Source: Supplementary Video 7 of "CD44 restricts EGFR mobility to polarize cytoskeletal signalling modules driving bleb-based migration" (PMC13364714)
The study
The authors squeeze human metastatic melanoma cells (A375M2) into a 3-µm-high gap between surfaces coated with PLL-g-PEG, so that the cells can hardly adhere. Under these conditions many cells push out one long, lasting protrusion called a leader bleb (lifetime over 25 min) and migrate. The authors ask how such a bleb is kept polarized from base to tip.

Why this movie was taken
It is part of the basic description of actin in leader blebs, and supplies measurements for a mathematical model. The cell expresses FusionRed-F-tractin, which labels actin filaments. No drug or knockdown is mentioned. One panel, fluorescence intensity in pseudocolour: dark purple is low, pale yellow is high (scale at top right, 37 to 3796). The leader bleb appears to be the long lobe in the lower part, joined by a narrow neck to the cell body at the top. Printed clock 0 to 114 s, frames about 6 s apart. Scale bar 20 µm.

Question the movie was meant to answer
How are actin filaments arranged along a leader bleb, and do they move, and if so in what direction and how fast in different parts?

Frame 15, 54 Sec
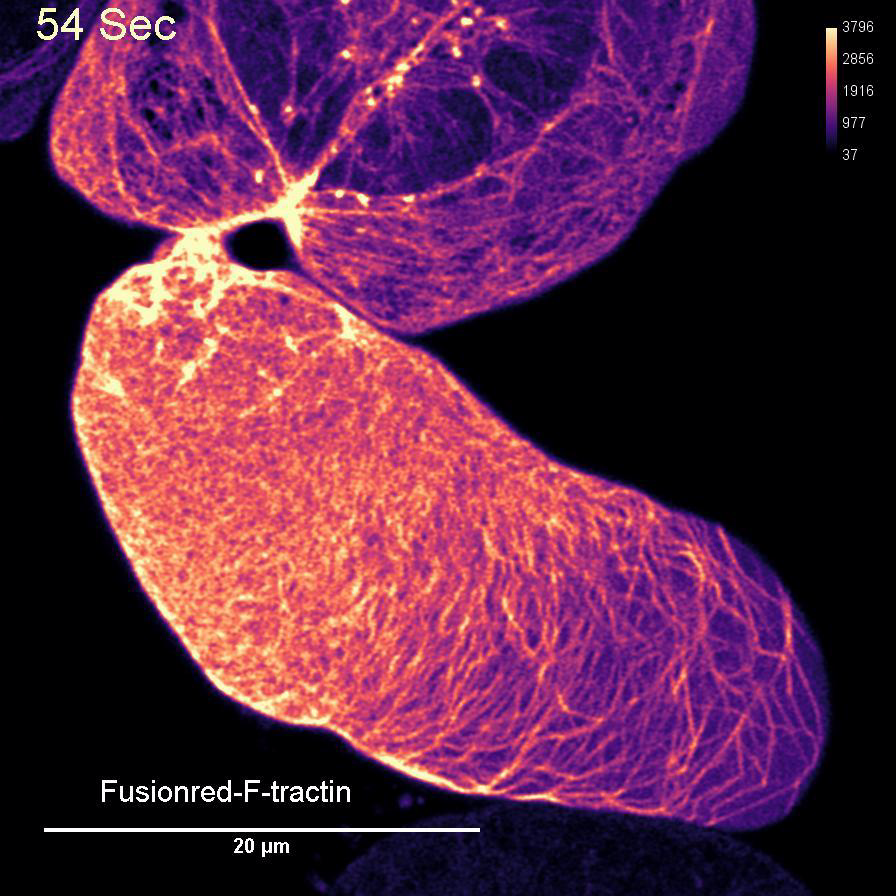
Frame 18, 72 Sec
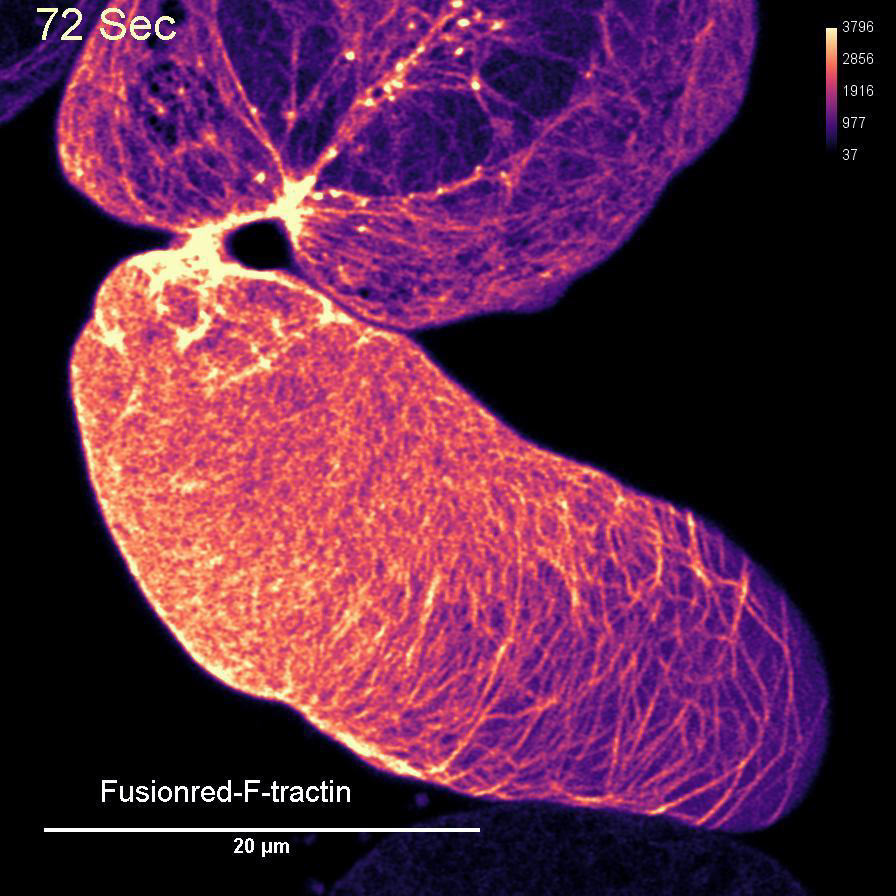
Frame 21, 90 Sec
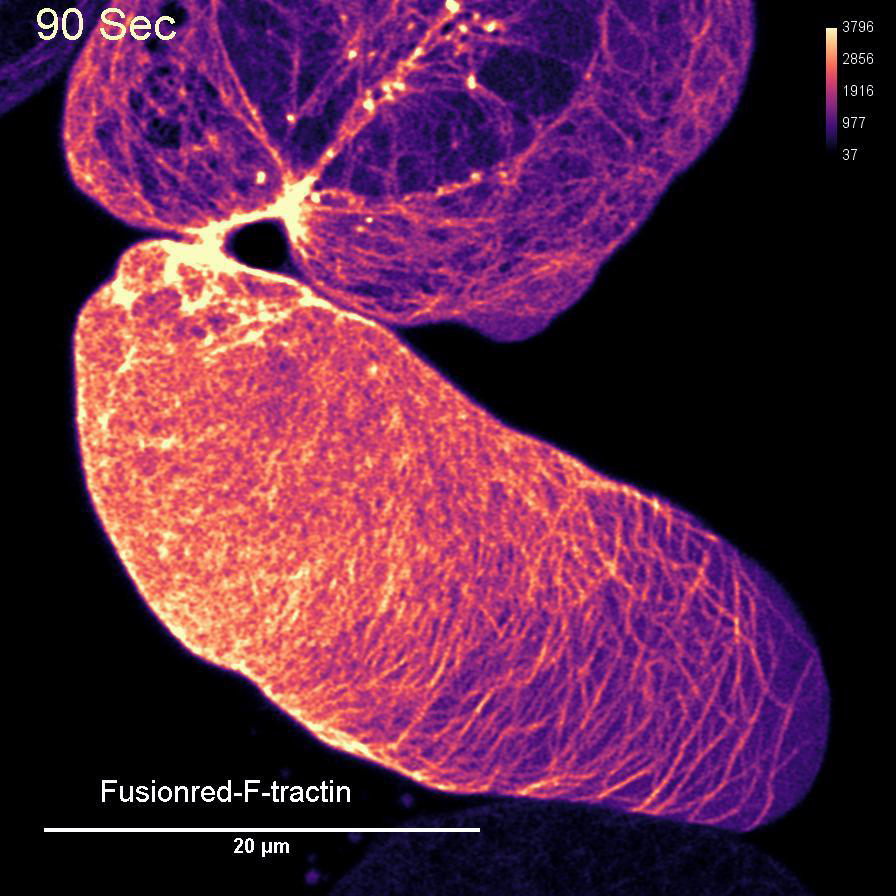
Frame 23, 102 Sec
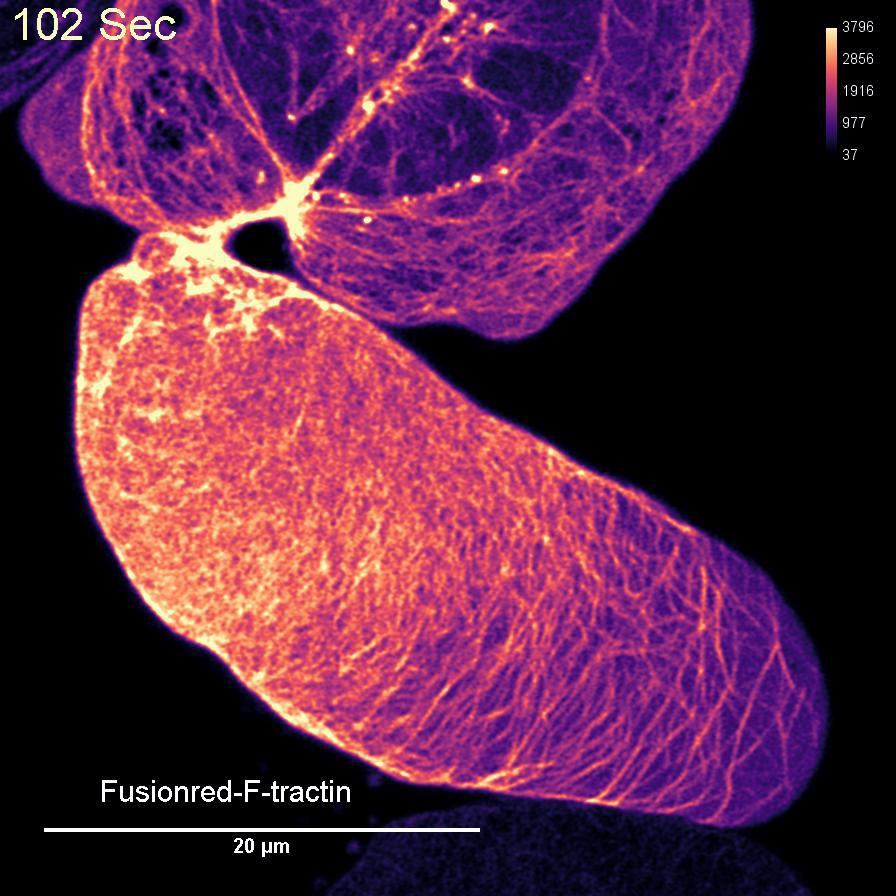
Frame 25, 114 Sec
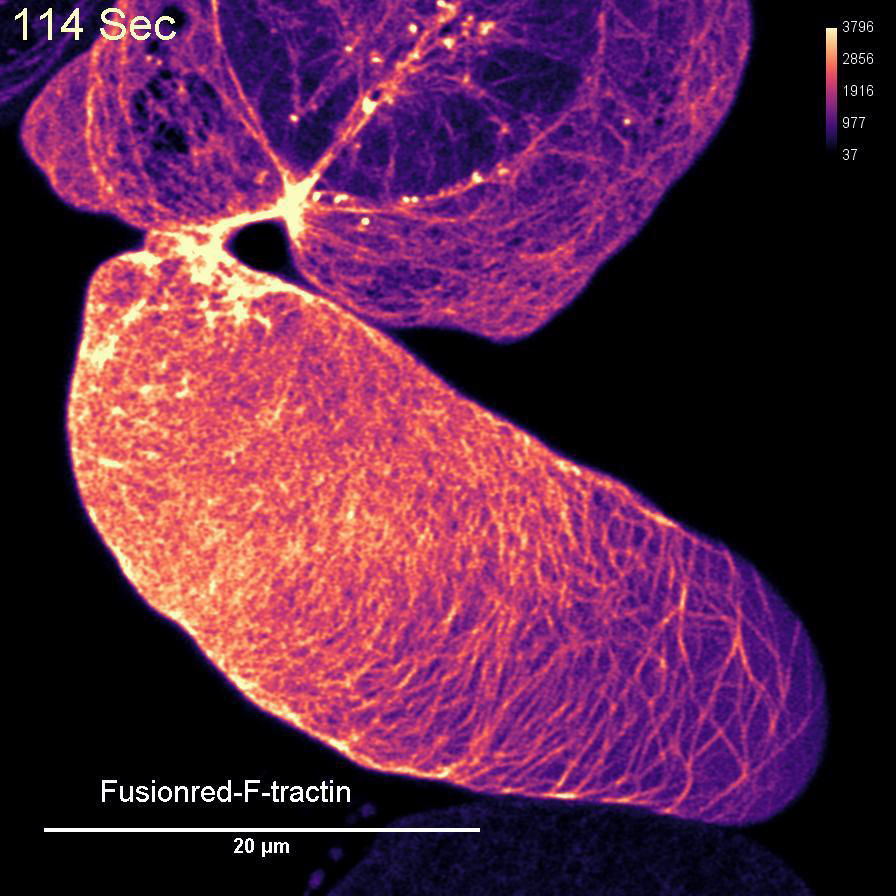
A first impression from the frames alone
Flow speeds up at the tip first and near the neck last. Speeds tracked in the notes rise near the tip in 54-72 s (about 0.13 to 0.14 µm/s), then in mid-bleb in 72-90 s (about +0.015 µm/s). They rise only slightly near the base in 90-114 s (facing flank about 0.075 to 0.09). If the cortex were simply pulled harder from the neck, the base should respond first or everything together. A tip-to-base order suggests instead that resistance fell, or the network contracted or softened, first at the front. It would mean the bleb's flow is partly set by the cap and not only by myosin at the neck. The increments are close to tracking error, so the order is tentative.

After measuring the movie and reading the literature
Bleb actin flow quickens; front-first order unproven
In one squeezed melanoma cell the backward actin flow in its long bleb sped up by about a quarter in under a minute everywhere except near the neck; it seemed to begin at the front, but that order does not pass a strict test and a second untreated bleb did the opposite.

The claimed front-to-base order is not established. It appears in 1 of 2 untreated blebs tracked, and there a strict test against a simultaneous start gives p = 0.107 (0.075-0.21 for other ranges). Myosin, force and local perturbation were not available, so cause is untested.

What is solid is the speed-up. Actin in this leader bleb streams towards the neck, and I tracked it with 372 windows in every frame pair. From the first half-minute to the last 24 s, speed rose 21-30% in all zones beyond 15 µm from the neck, for example from 6.2 to 8.0 µm/min at 20-25 µm. At 10-15 µm it rose 9%, and at 0-10 µm it did not rise. Tracker error on known motion is much smaller beyond 10 µm, smaller windows agree, and the neck stays still.

The order looks real to the eye: half-rise falls from 85 s at 10-15 µm to 56 s at the tip, in both flanks. But one shared change carries 92% of the variation beyond 10 µm, and zones from 20 to 35 µm differ by about 3 s. The tip zone stays clearly above its own noise only from 87 s, later than the middle at 57 s.

Where the extra speed arises argues against the cap. Nearly all of the final gain builds up between about 7 and 23 µm, and none beyond. Compression there rises steadily from 6-25 s, earlier than the tip speeds up at 33 s. Since the base keeps its speed, everything further out is carried faster. I infer stronger mid-bleb shortening. Against this, F-tractin there does not become denser, the first part of the gain is spread out along the bleb, and published myosin is low in the distal half. Faster assembly at the tip and pressure from the approaching neighbour cell remain possible.

In Video 8 the untreated bleb rose most at its base (+48%, elsewhere 16-20%; base-first trend p = 0.07), and the jasplakinolide bleb did not speed up. Video 5 could not be tracked.

The source plots this bleb's profiles over time in Extended Data Fig. 2i, with the same fan. Its key labels fast profiles early and slow ones late, opposite to the movie, so it seems reversed. The text does not discuss time. The nearest outside work, PMC4328143, already links front-fast flow to contractility gradients.

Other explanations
(1) First reader: resistance falls or the network softens first at the cap (0.08). For: order of onsets. Against: order not significant; most gain arises in mid-bleb; opposite pattern in the DMSO bleb; tip F-tractin did not fall at 54-72 s. No mechanical readout.

(2) Faster actin assembly at the tip feeds the flow (0.12). For: the paper places RhoA activity at the tip and suggests formin assembly there; tip F-tractin rose from 72 to about 83 by 24-36 s, before the speed-up. Against: no perturbation; mid-bleb compression starts as early.

(3) Stronger pull at the neck (0.05). Against: 0-10 µm does not speed up. It fits the DMSO bleb better than this one.

(4) Tracking error, drift or clock error produces the rise (0.05). Against: neck steady, base does not rise. For a small part: frame-to-frame changes are correlated along the bleb (mostly 0.5-0.95), notably 90-96 s.

(5) Outside load or shape change (0.10). The neighbouring cell below moves towards the bleb, fastest at about 72-96 s (2-3.4 px per frame), and the segmented bleb area, which may include some of that cell, rises about 1%. Not excluded.

Separately, I put about 0.5 on the apparent order being chance or a by-product of opposite trends at base and front.

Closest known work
Nearest: PMC13364714 (source, opened): same bleb, speed against position at many times is plotted. Left as new: only the timing along the bleb, which is not significant here, and the apparent reversed time key.

PMC4328143 (opened): stable-bleb cells; flow fastest in front, decaying to the rear; contractility fluctuations and gradients drive polarity and flow. Same kind of explanation; no speed-up timing along the bleb in the passages read.

PMC4522647 (opened): A375 leader blebs, flow to the neck, myosin II at the neck and nearly absent from the distal half. No acceleration order in the passages read. Its myosin pattern fits poorly with strong contraction far forward.

PMC8253594 (opened): A375-M2 at 3 µm; cofilin-1 inactivation cuts flow by about 50%. No spatial lag in the passages read.

PMC9000090 (abstract only): modelled pulses and travelling waves in actomyosin cortex.

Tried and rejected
Clock error or drift as cause of the rise: rejected. Window-size artefact: rejected. Neck-led pull in this bleb: rejected. Video 5 as a high-rate replicate: abandoned, front-half tracking failed (near-zero values) in a bending, growing bleb. Spatial-block bootstrap (100% of draws later at 15-20 µm than in front) not accepted as proof of order, because it ignores time-correlated common noise. DMSO half-rise times in its front zones (about 119-124 s) not trusted, because those zones start with a dip. Strain trends at 24-31 and 31-39 µm (+0.018 ± 0.019, -0.046 ± 0.031) too noisy to date.

